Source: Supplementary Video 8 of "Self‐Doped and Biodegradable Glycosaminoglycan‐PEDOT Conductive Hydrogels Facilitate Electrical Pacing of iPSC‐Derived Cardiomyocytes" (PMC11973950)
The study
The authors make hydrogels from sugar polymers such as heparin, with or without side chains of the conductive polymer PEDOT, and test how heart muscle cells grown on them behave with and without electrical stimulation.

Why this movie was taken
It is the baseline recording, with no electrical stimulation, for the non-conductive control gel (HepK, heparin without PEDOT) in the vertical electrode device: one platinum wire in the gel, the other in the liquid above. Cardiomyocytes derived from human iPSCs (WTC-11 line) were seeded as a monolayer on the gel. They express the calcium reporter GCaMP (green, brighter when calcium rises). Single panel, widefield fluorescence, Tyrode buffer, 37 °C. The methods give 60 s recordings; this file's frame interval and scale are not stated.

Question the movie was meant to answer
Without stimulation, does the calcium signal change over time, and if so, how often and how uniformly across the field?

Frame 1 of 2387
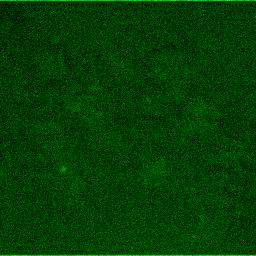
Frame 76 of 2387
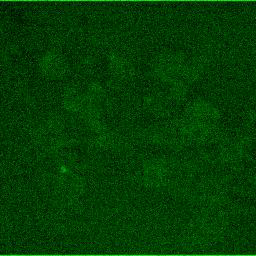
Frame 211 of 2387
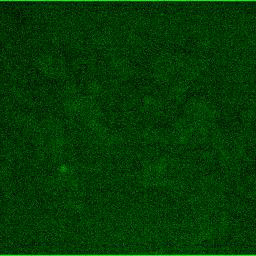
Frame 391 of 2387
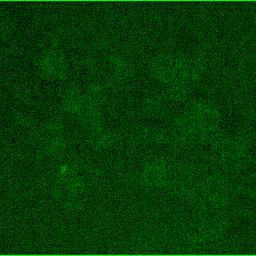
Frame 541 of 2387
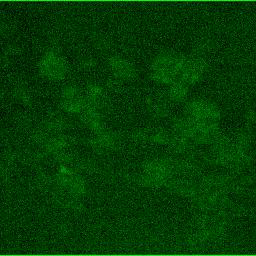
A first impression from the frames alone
Apparently one-way coupling: the network can recapture the edge cluster, but the edge cluster never visibly captures the network. Seen: the edge cluster fires in late network rest before 13 of 16 network beats, by 5 to about 38 frames, and the network never follows at a fixed delay. The network does seem to act the other way. In the three beats where the lead reached about 36-38 frames (second firings near 221, 853 and 2033), the edge cluster refires about 4 frames after the network and the next beat is shared. The lead then reopens irregularly, with 2, 4 and 8 led beats up to each reset. Established: a small source may fail to drive a large electrical load while the large tissue drives the small one (source-sink mismatch), and a pacemaker with exit block but no entrance block behaves like a resettable parasystolic focus. Inference: this gel culture may contain a small natural example of that. A shared driver outside the field and three chance coincidences are not excluded.

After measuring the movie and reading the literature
Large heart-cell tissue resets a small neighbour
In one recording of human heart cells on a non-conducting gel, a small clump beats on its own, but in three of three cases when the larger tissue beat about 0.9 s after it, the clump beat again and restarted its clock, while no effect of the clump on the larger tissue could be detected.

What carries the influence between the two tissues could not be tested: there is no voltage recording, separate pacing, uncoupling or view beyond the field. What follows concerns one cluster in one movie.

The field holds two rhythms. A large network beats 16 times in the minute and a small round cluster at the upper left 19 times. The 1 Hz pacing in Movie 7 sets the time base at about 25 ms per frame. The cluster leads 13 of 16 network beats by 5-38 frames without any fixed delay.

The cluster's second firings carry the result. In 3 of 3 led beats where the network arrived at least 35.8 frames (0.9 s) after the cluster, the cluster fired again about 4 frames (0.1 s) after the network; in the 10 led beats with a shorter gap it did not. The timing holds with a region that follows the drifting cluster and across thresholds. A full cluster cycle, 143-150 frames, follows each second firing, so the clock was reset, and the next beat is shared. Chance alignment is unlikely (p=0.004). A simulation with capture and reset matches the counts of beats, short intervals and leads, while uncoupled or unreset versions do not; but it underpredicts shared beats and reproduces the full pattern in only 1.3% of runs.

In the other direction no capture was found. The network's interval follows cluster timing with slope 0.16 (-0.23 to 0.55), where fixed-delay capture needs 1, and its activation order is the same in all 16 beats. A faint rise in the nearest cells matches stray light in empty field. Weak influence remains possible.

Failure of a small source to drive a large load is a fair inference. A mechanical link is an open alternative: network contraction moves a marker 6.6 pixels and is half complete before the cluster responds, while lone cluster beats do not move it.

The paper reports that control gels had some clusters out of step with the rest, but Figure 4 and the supplements show no analysis of their timing. None of five other movies opened shows a comparable region. The nearest paper opened, PMC12900431, measures resetting in human stem-cell heart spheroids and models a focus reset without return effect. What remains new is a natural example in one dish, resting on three resets.

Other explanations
1. Chance overlap of independent rhythms. For: only three events. Against: p=0.004 by time shift, and the uncoupled simulation gives no short intervals. About 3%.
2. The edge drives the network through a lengthening delay, with return beats (Wenckebach-like). For: the longest delays precede the return beats. Against: the network fires first in 3 of 3 shared beats, the delay also shrinks (15.4, 8.9, 4.7), and the network's activation order does not change in 16 of 16 beats. About 5%.
3. Mechanical rather than electrical link. For: network contraction moves a marker by 6.6 px, half complete 0.85 ± 0.56 frames after the calcium half-rise, before the edge responds; the cluster sits nearer the network on second firings; lone edge beats do not move the marker. Against: nothing decisive; only one marker, far from the cluster, was tracked. This changes the carrier, not the one-way reset. About 35% as carrier.
4. Off-field driver of both. It must fire near the network's time and reach the edge late. Not testable in this field. About 10%.
5. Intrinsic double-firing of the edge cluster. For: the 39-42 frame interval is fairly constant, and Movie 6 has spontaneous doublets about 20 frames apart. Against: all 3 doublets coincide with a network beat 36-38 frames after the first firing, and none occurs otherwise. About 5%.
6. Light bleed, drift or splicing. Bleed into empty field 1-5 grey levels against edge peaks of 41-66; timing survives background subtraction and a drift-following region. The field jumps right after about frame 1700, but the cluster also creeps downward from the start. About 1%.

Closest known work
NEAREST: PMC12900431 (opened by keyword): phase resetting of human iPSC-cardiomyocyte spheroids by light pulses, and a modulated-parasystole model with refractory period and delay, in which sinus beats reset the ectopic focus and ectopic beats are assumed not to reset the sinus. Same logic. It uses artificial stimuli and patient ECGs. Left as new: a natural two-tissue example in one dish, with three resets.
PMC12787915 (opened by keyword): single cardiomyocytes on fibres, first independent, then partly and late driven by a paced monolayer (every second wave passed). Same delayed partial transmission; no spontaneous network and no reset analysis seen.
PMC3123623 (opened by keyword): cardiomyocyte networks joined by fibroblasts lose and regain synchrony; no one-way reset in the passages read.
PMC6864514 (opened by keyword): rat pacemaker spheroids joined directly to a monolayer start only 8-17% of beats. Source-sink failure, engineered system.
PMC8178324 (opened by keyword): joined clusters settle to a slower rhythm. PMC9583221 (opened by keyword): nodal end leads a nodal-atrial tissue. PMC7523067 and PMC13382989 (opened by keyword): graft-host coupling.
PMC8313529 (not opened, abstract only): mechanical communication between cardiac spheroids.

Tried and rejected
Measurements that went against the reading: (a) the patch of cells nearest the cluster brightened by 0.38 grey level at 10 lone edge beats (null SD 0.25, p=0.015). Before the drift it is 0.21 ± 0.33, no more than in empty field beside the cluster (0.18 ± 0.30), and the late rise also appears in empty field (0.63, 0.81), against about 40 for a real beat there, so it is read as bleed. (b) Network brightness dipped by 0.41 ± 0.14 at one time point around lone edge beats; not significant when averaged. (c) Simulation misfits: shared beats, longest lead, joint outcome 1.3%. (d) Capture slope intervals are wide.
Inconclusive: uncaptured edge interval against lead, r=-0.36, p=0.34. A shoulder up to 0.07 of peak at lead 28.5 is no larger than bleed and is not claimed as a partial response. Late onsets in the nearest patch (to -1.7 frames) are contaminated by the drifting cluster and not used. A first simulation scored shared beats wrongly and was replaced. A statement about step sizes in the lead in the earlier draft was wrong and is removed.

